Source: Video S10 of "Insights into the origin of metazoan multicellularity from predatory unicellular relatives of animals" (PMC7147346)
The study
The authors isolated three free-living freshwater single-celled holozoans (protists related to animals), kept them in clonal culture, and described their cell forms, behaviour and ultrastructure by light and electron microscopy.

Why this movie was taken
It is part of the basic description of how one species, Syssomonas multiformis (clone Colp-12, from a freshwater pool in Vietnam), behaves towards bacteria. Live, unlabelled cells; no mutant or drug treatment is stated. Cultures were routinely kept with the flagellate Parabodo caudatus and the bacterium Pseudomonas fluorescens, so other organisms may be in view. Live observations were made at 22 °C, with differential interference contrast optics (63x water immersion) and an analog video camera. Single panel; the blue is background, not a marker, and light and dark edges are optical relief. No clock or scale bar is visible in the frames supplied; frame interval is not stated. For size, flagellated cells of this species are given as 7–14 µm across.

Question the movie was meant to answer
How, if at all, does a Syssomonas cell interact with bacteria around it, and does its shape or position change?

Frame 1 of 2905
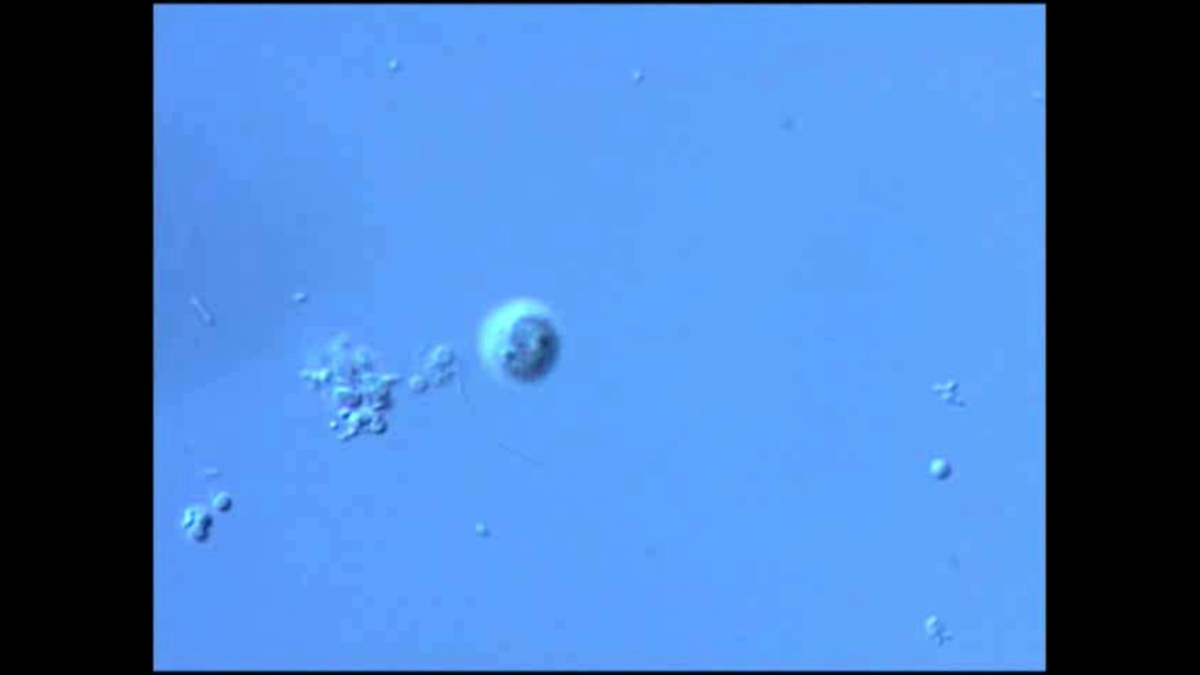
Syssomonas multiformis is a predatory single-celled relative of animals, and the round cell near the centre is probably our subject, resting or only loosely attached. Its outline is smooth and nearly circular, with no visible pseudopod or feeding cup. The granular interior fits a cytoplasm holding vesicles, perhaps food vacuoles or reserves, but unlabelled DIC cannot identify them.

From other work, this species swims with a single posterior flagellum, and can also become amoeboid or round up into a cyst-like form. It feeds largely on other eukaryotes, such as the Parabodo kept in culture, and can also take bacteria. Changing shape would rely on remodelling of cortical actin, and swimming on the flagellar axoneme.

Clusters of small rounded bodies lie beside the cell, the nearest separated from it by a narrow gap. They are probably clumped bacteria, possibly mixed with debris or cell remnants. Two faint threads lie close by; either could be part of a flagellum, a fine filopodium or a thin bacterium, and neither can be traced to the cell.

The movie asks whether the cell ignores, gathers or engulfs bacteria, and whether it deforms or moves to do so. At this starting point no contact is visible, and one frame cannot show whether the cell is moving.

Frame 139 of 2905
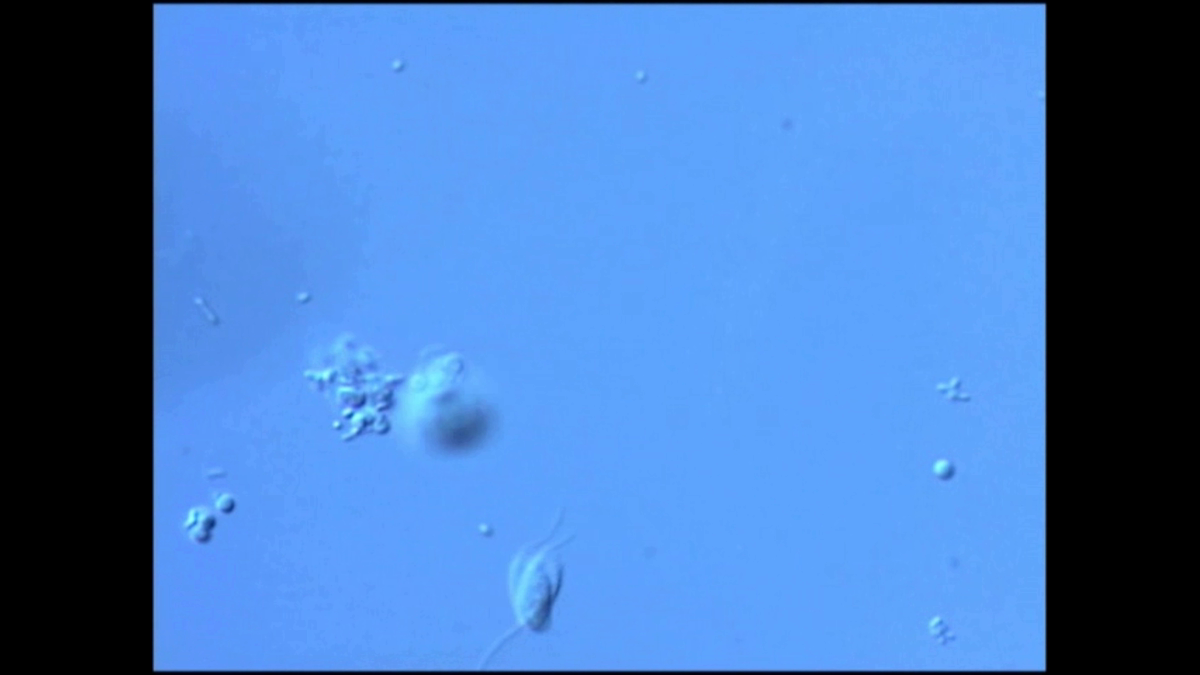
The Syssomonas cell is actively moving. It edges slowly toward the small clump beside it, then shifts faster, passing along one side and ending partly over it from the other. The main clump and scattered particles hold their places, so bulk flow is an unlikely cause. The cell's body stays round, and its refractile inclusions change arrangement, which suggests it rolls as it travels. Flagellar beating is the likeliest motor, since no pseudopod appears.

The two threads noted earlier curved differently before disappearing from view. That favours in-focus stretches of a flagellum over bacteria, though its attachment is still not visible. My earlier suggestion that the cell was resting no longer holds.

Engulfment is not shown: the clump's bodies remain distinct while the overlapping cell is blurred, so the two probably lie at different depths. Whether the cell sensed the clump or met it by chance is open.

A slender flagellate has also arrived, probably Parabodo, the usual eukaryotic prey. It has not touched the Syssomonas cell.

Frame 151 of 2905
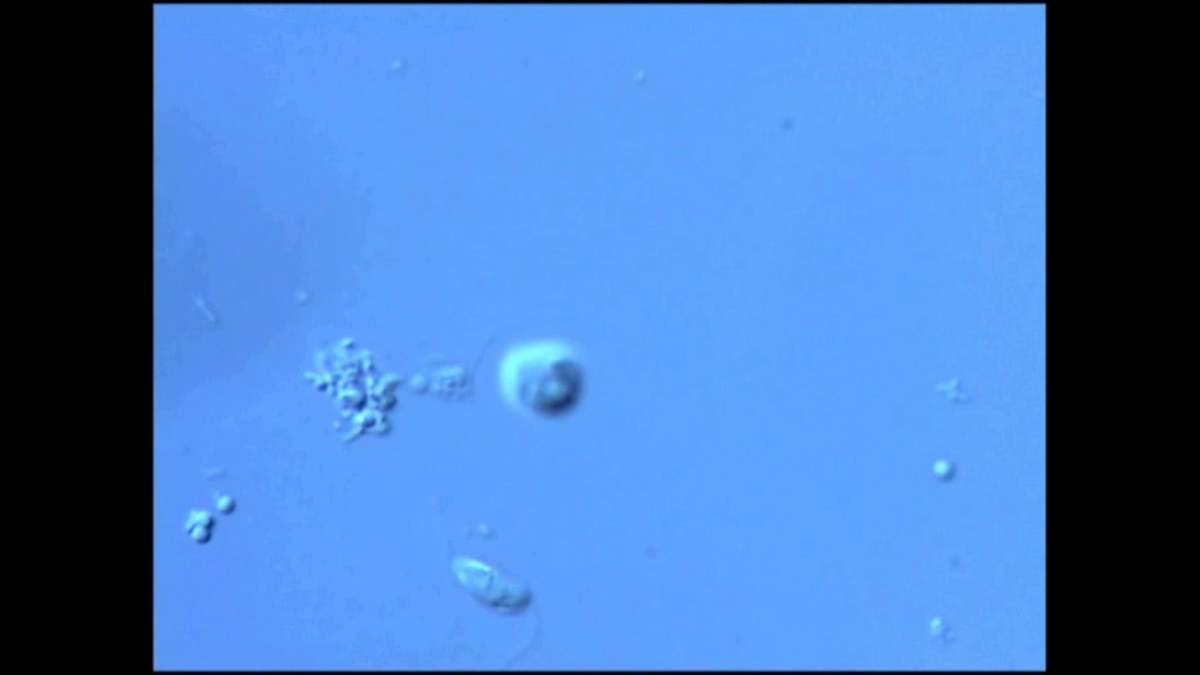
The Syssomonas cell leaves the small clump without visibly feeding on it. It slides off slowly at first, then crosses a larger distance in a quick burst and has almost stopped by the end. The clump stays where it was, next to the larger one, so the cell has neither engulfed it nor towed it away, though loss of a single bacterium could go unseen.

The focal level shifted during the move, sharpening the cell while surface particles blurred. This supports the earlier idea that the cell passed above or below the clump, and its smaller appearance need not mean shrinkage.

A fine curved thread lies between the clump and the departing cell, where a trailing posterior flagellum would be expected. Flagellar thrust would probably explain the burst, but no attachment is visible. The body stays rounded, with no pseudopod.

The probable Parabodo has turned and drifted slightly, its own flagellum trailing, still without touching Syssomonas.

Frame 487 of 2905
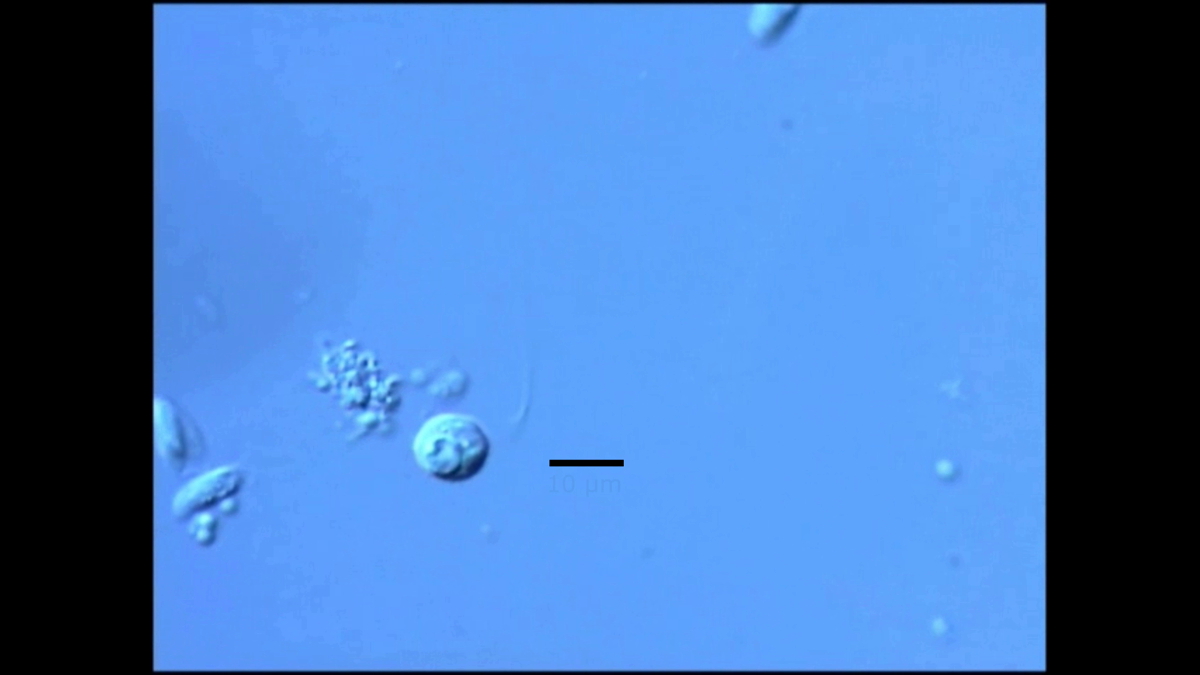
The Syssomonas cell stays with the clumps rather than leaving, so the departure I described was only a brief excursion, and it now shows its flagellum. Several times during its back-and-forth swimming beside the small clump, a single thread runs straight from the cell margin and points away from the direction of travel. That fits the single posterior flagellum known for this species, so flagellar thrust very probably drives these moves. The cell then travels around the small clump and nearly stops close to both clumps.

The inclusions keep rearranging while it wanders, consistent with rolling, and then hold one arrangement over roughly the last quarter of the interval. Cell and clumps often lie in different focal planes earlier, and come closer to shared focus once it slows, so the cell has probably settled toward their level. A long, hooked thread then lies beside it, its base at times reaching the margin.

The small clump is still there, and no engulfment or feeding pseudopod is visible. Repeated return could reflect chemical attraction, loose tethering or confined swimming; the movie cannot yet separate these.

The scale bar puts the cell near 10 µm. Early on, a probable Parabodo swims through the space between the larger clump and Syssomonas and away again, uncaptured. Others pass or gather by distant particles.

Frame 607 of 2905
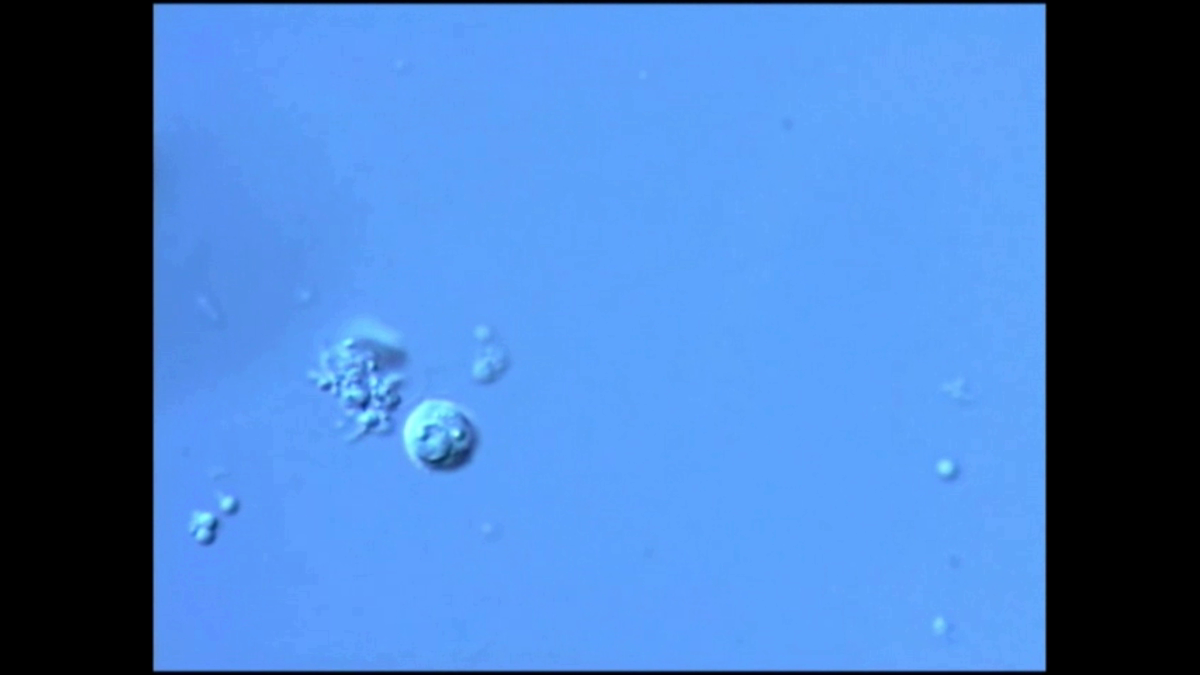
The Syssomonas cell has nearly stopped and lets probable prey pass without catching it. It creeps only about 2 µm toward the larger clump, and its large rounded inclusion keeps the same orientation, so it is still not rolling. The body stays round, with no feeding cup or pseudopod. The hooked thread, very probably its flagellum, stays beside the nearly still cell, and less and less of it can be seen until it fades. The flagellum may be dropping out of focus or changing position; shortening cannot be told from this.

Two probable Parabodo swim in and pass around the small clump, one apparently squeezing between Syssomonas and the larger clump. One then skirts the Syssomonas cell and leaves; the other lingers at the small clump before moving to the larger one, perhaps grazing bacteria. Why Syssomonas does not respond is unclear: it may be satiated, or the swimmers may pass at another depth.

During these visits the small clump turns and shifts several micrometres away from the larger one. Parabodo probably pushed it, by contact or flagellar currents, so the small clump is loose, while the larger one stays put.

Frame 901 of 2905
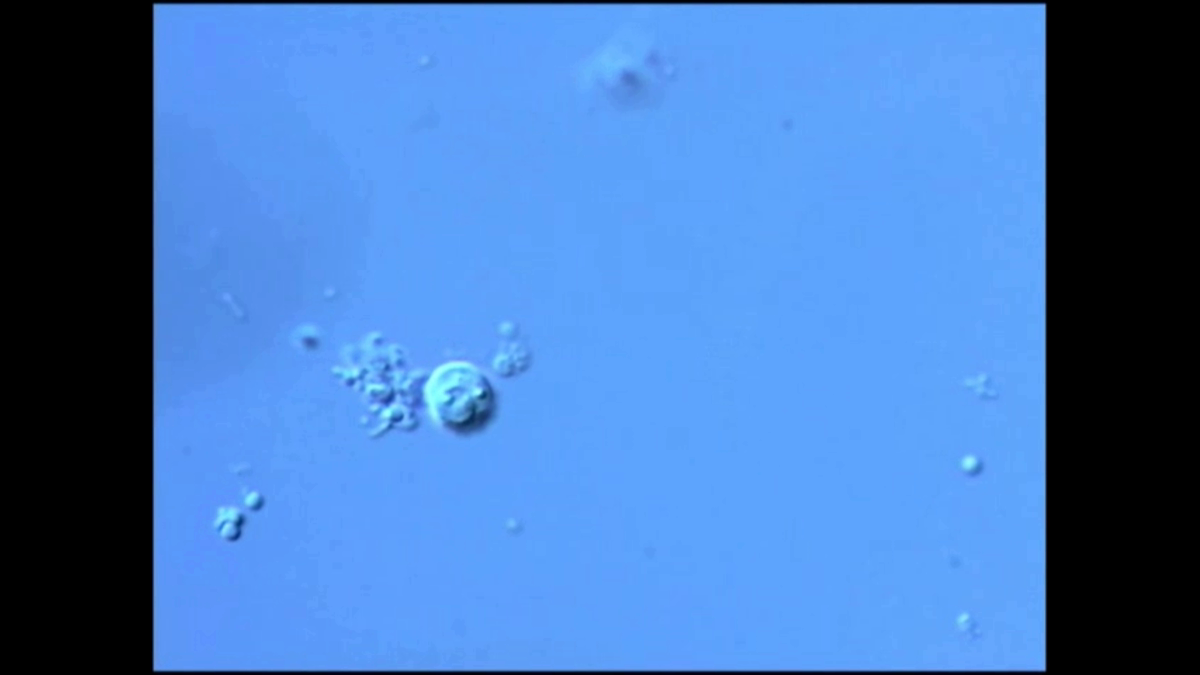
The Syssomonas cell creeps slowly along the edge of the larger clump until it sits between the two clumps. An on-screen label now identifies the small clump as bacteria, confirming that part of my earlier guess. Measured against settled particles, because the whole field shifted, the cell travels about 4–5 µm, slowing slightly. It ends apparently against the larger clump and only a narrow gap from the labelled bacteria.

The cell stays round, and its main inclusions keep nearly the same arrangement, so it slides rather than rolls. Weak flagellar thrust, or pulling on a fine adhesive thread too thin to resolve, could produce such slow movement; no pseudopod is seen. Both clumps keep their spacing, so neither is being gathered yet, and no uptake is visible.

A blurred, granular body drifts across at another depth. During a brief refocus it resolves into a loose cloud of short rods and rounded bodies, so it is a floating group of bacteria rather than a cell. A round body about 3 µm across also approaches the larger clump; it is too small for Parabodo and shows no flagellum, so it is probably a bacterium or a drifting particle. Syssomonas does not visibly respond to either.

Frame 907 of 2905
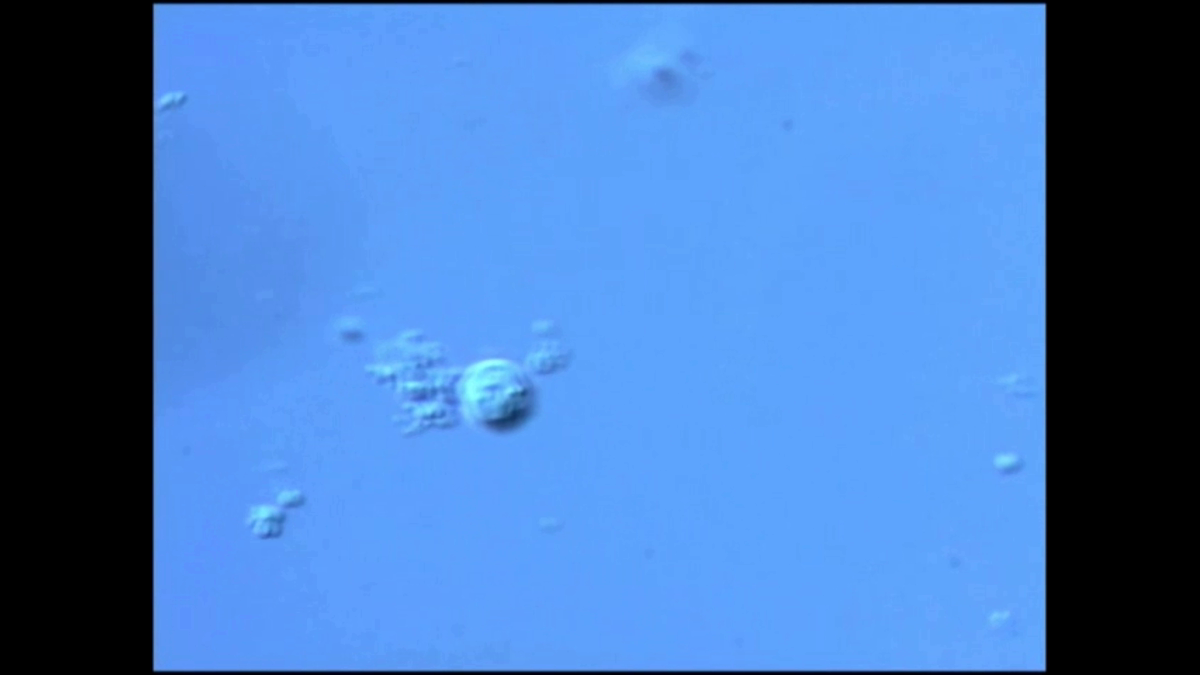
The Syssomonas cell does not visibly act over these few frames. It keeps its place against the larger clump and its narrow gap from the labelled bacteria. Cell, both clumps and distant settled particles all shift together by about the same amount, which means the specimen was moved under the objective; the bacteria are not being towed and the cell is not swimming. The sideways stretching of the bacterial bodies is motion smear, so it should not be read as bacteria being pulled or deformed.

The cell stays round, with no pseudopod or feeding cup. That it keeps its position through the shift fits settling or weak adhesion, but so brief a jolt, in which the surrounding fluid probably moved too, is a poor test of attachment.

The small round body near the larger clump moves slightly relative to it, so it is free in the fluid, either drifting or swimming. The floating bacterial cloud seen crossing earlier now simply keeps pace with the field.

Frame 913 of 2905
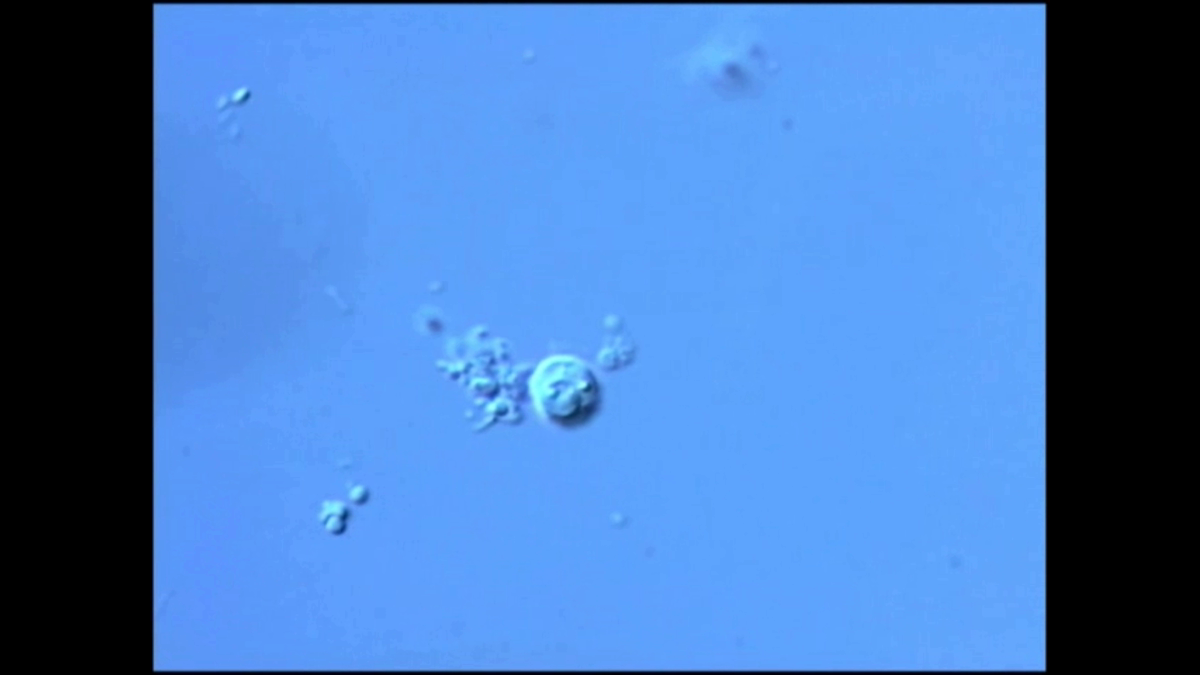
The Syssomonas cell again does nothing visible to the bacteria. The specimen finishes moving under the objective early in this interval and then holds still. Cell, clumps and distant settled particles have all travelled together, so the displacement is not swimming or towing.

With the smear gone, the labelled bacteria appear as a few separate rounded bodies, still a narrow gap from the cell, and none has visibly been taken in. The cell still sits against the larger clump, but whether it is attached cannot be told.

Its body is round, without a pseudopod or feeding cup. The sharp view shows a large rounded inclusion beside curved, refractile ones, in much the same arrangement as before the jolt, so the cell has not rolled. These are possibly food vacuoles or reserves; their contents cannot be identified.

The small blurred body has probably edged closer to the larger clump. It stays round and shows no flagellum, so drift in the fluid explains this as well as swimming would.

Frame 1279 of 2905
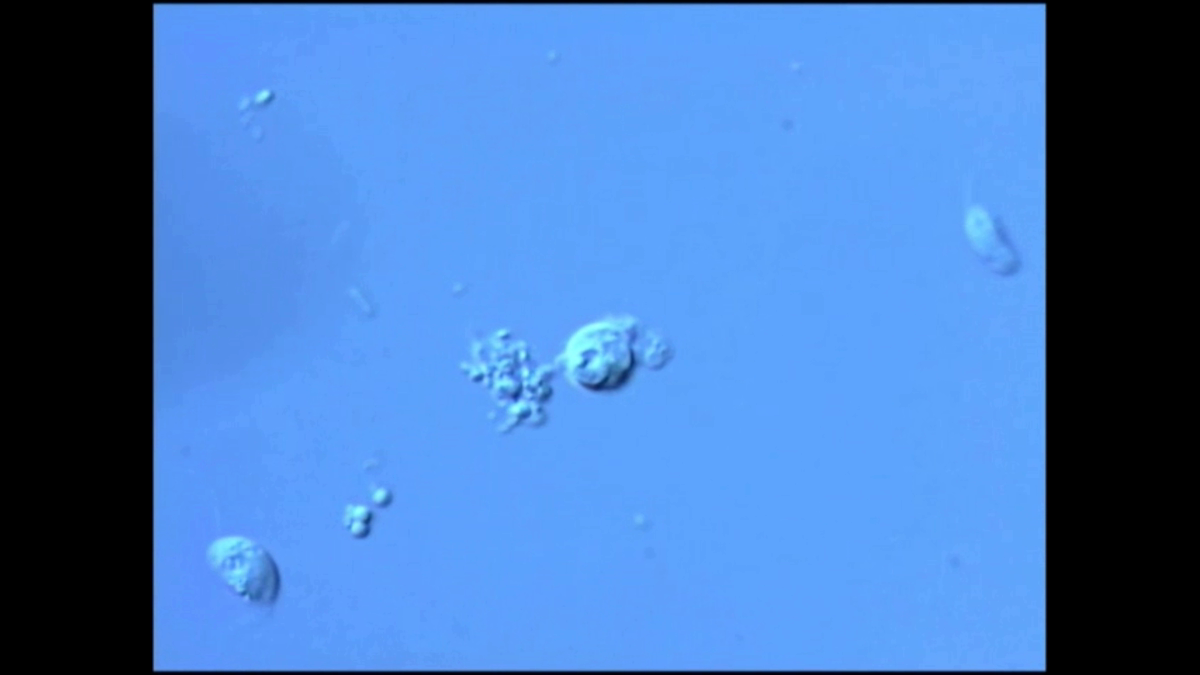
The Syssomonas cell now pushes out a broad pseudopod and creeps onto the labelled bacteria, losing its round outline for the first time. A soft, ruffled fringe develops along the side facing the bacteria and grows into a broad, angular lobe. Late in the interval its leading corner reaches the lone body above the small clump, which can then no longer be separated from the cell edge. Local actin assembly probably drives this extension. A late focus shift makes the cell look rounder, with only a low bulge, but the lobe had enlarged while focus was steady.

Relative to settled particles the cell travels roughly 5 µm, while the larger clump stays put. The opposite side of the cell draws out into a short tapered link to the larger clump, perhaps an adhesive strand, a flagellar base or merely bacteria. The remaining labelled bacteria have shifted a couple of micrometres away, apparently pushed rather than gathered, and uptake is not shown.

The small round body passes over the larger clump and goes out of focus, still without a flagellum in view. Other swimmers, some with trailing flagella, arrive without contact; the plump one could be Parabodo or another Syssomonas.

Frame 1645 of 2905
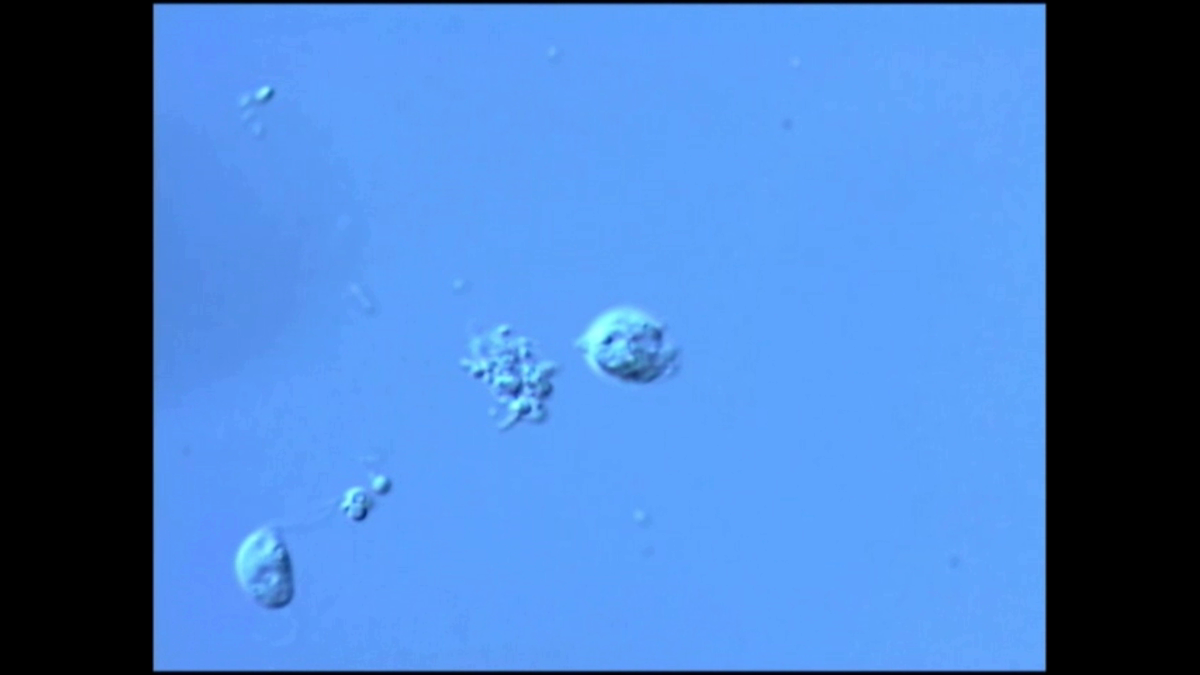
The Syssomonas cell is now spreading over the labelled bacteria, and may be starting to engulf them. The cell first broadens against them, its near side becoming angular, then creeps on by a few micrometres. The bacteria are nudged a further 2 µm or so, staying recognisable as separate bodies pressed into the cell edge for most of the interval, before their outlines merge into a narrowing granular fringe. This strengthens the pseudopod interpretation: local actin assembly probably pushes the membrane around them, as in phagocytosis elsewhere.

Late on, a rounded, dark-rimmed profile about 4 µm across appears just inside the contact side. It could be a forming cup or food vacuole, but it emerges as the focus changes, so it could also be an older inclusion or a fold of the cell lying over the bacteria. Closure around bacteria is not seen.

A gap opens between the cell and the larger clump as their link is lost. A small point remains on the cell's trailing side, so at least part of the link was probably cellular, perhaps an adhesive strand or a flagellar base.

A plump swimmer leaves, and one like it later appears. Faint threads at both ends favour Parabodo over another Syssomonas.

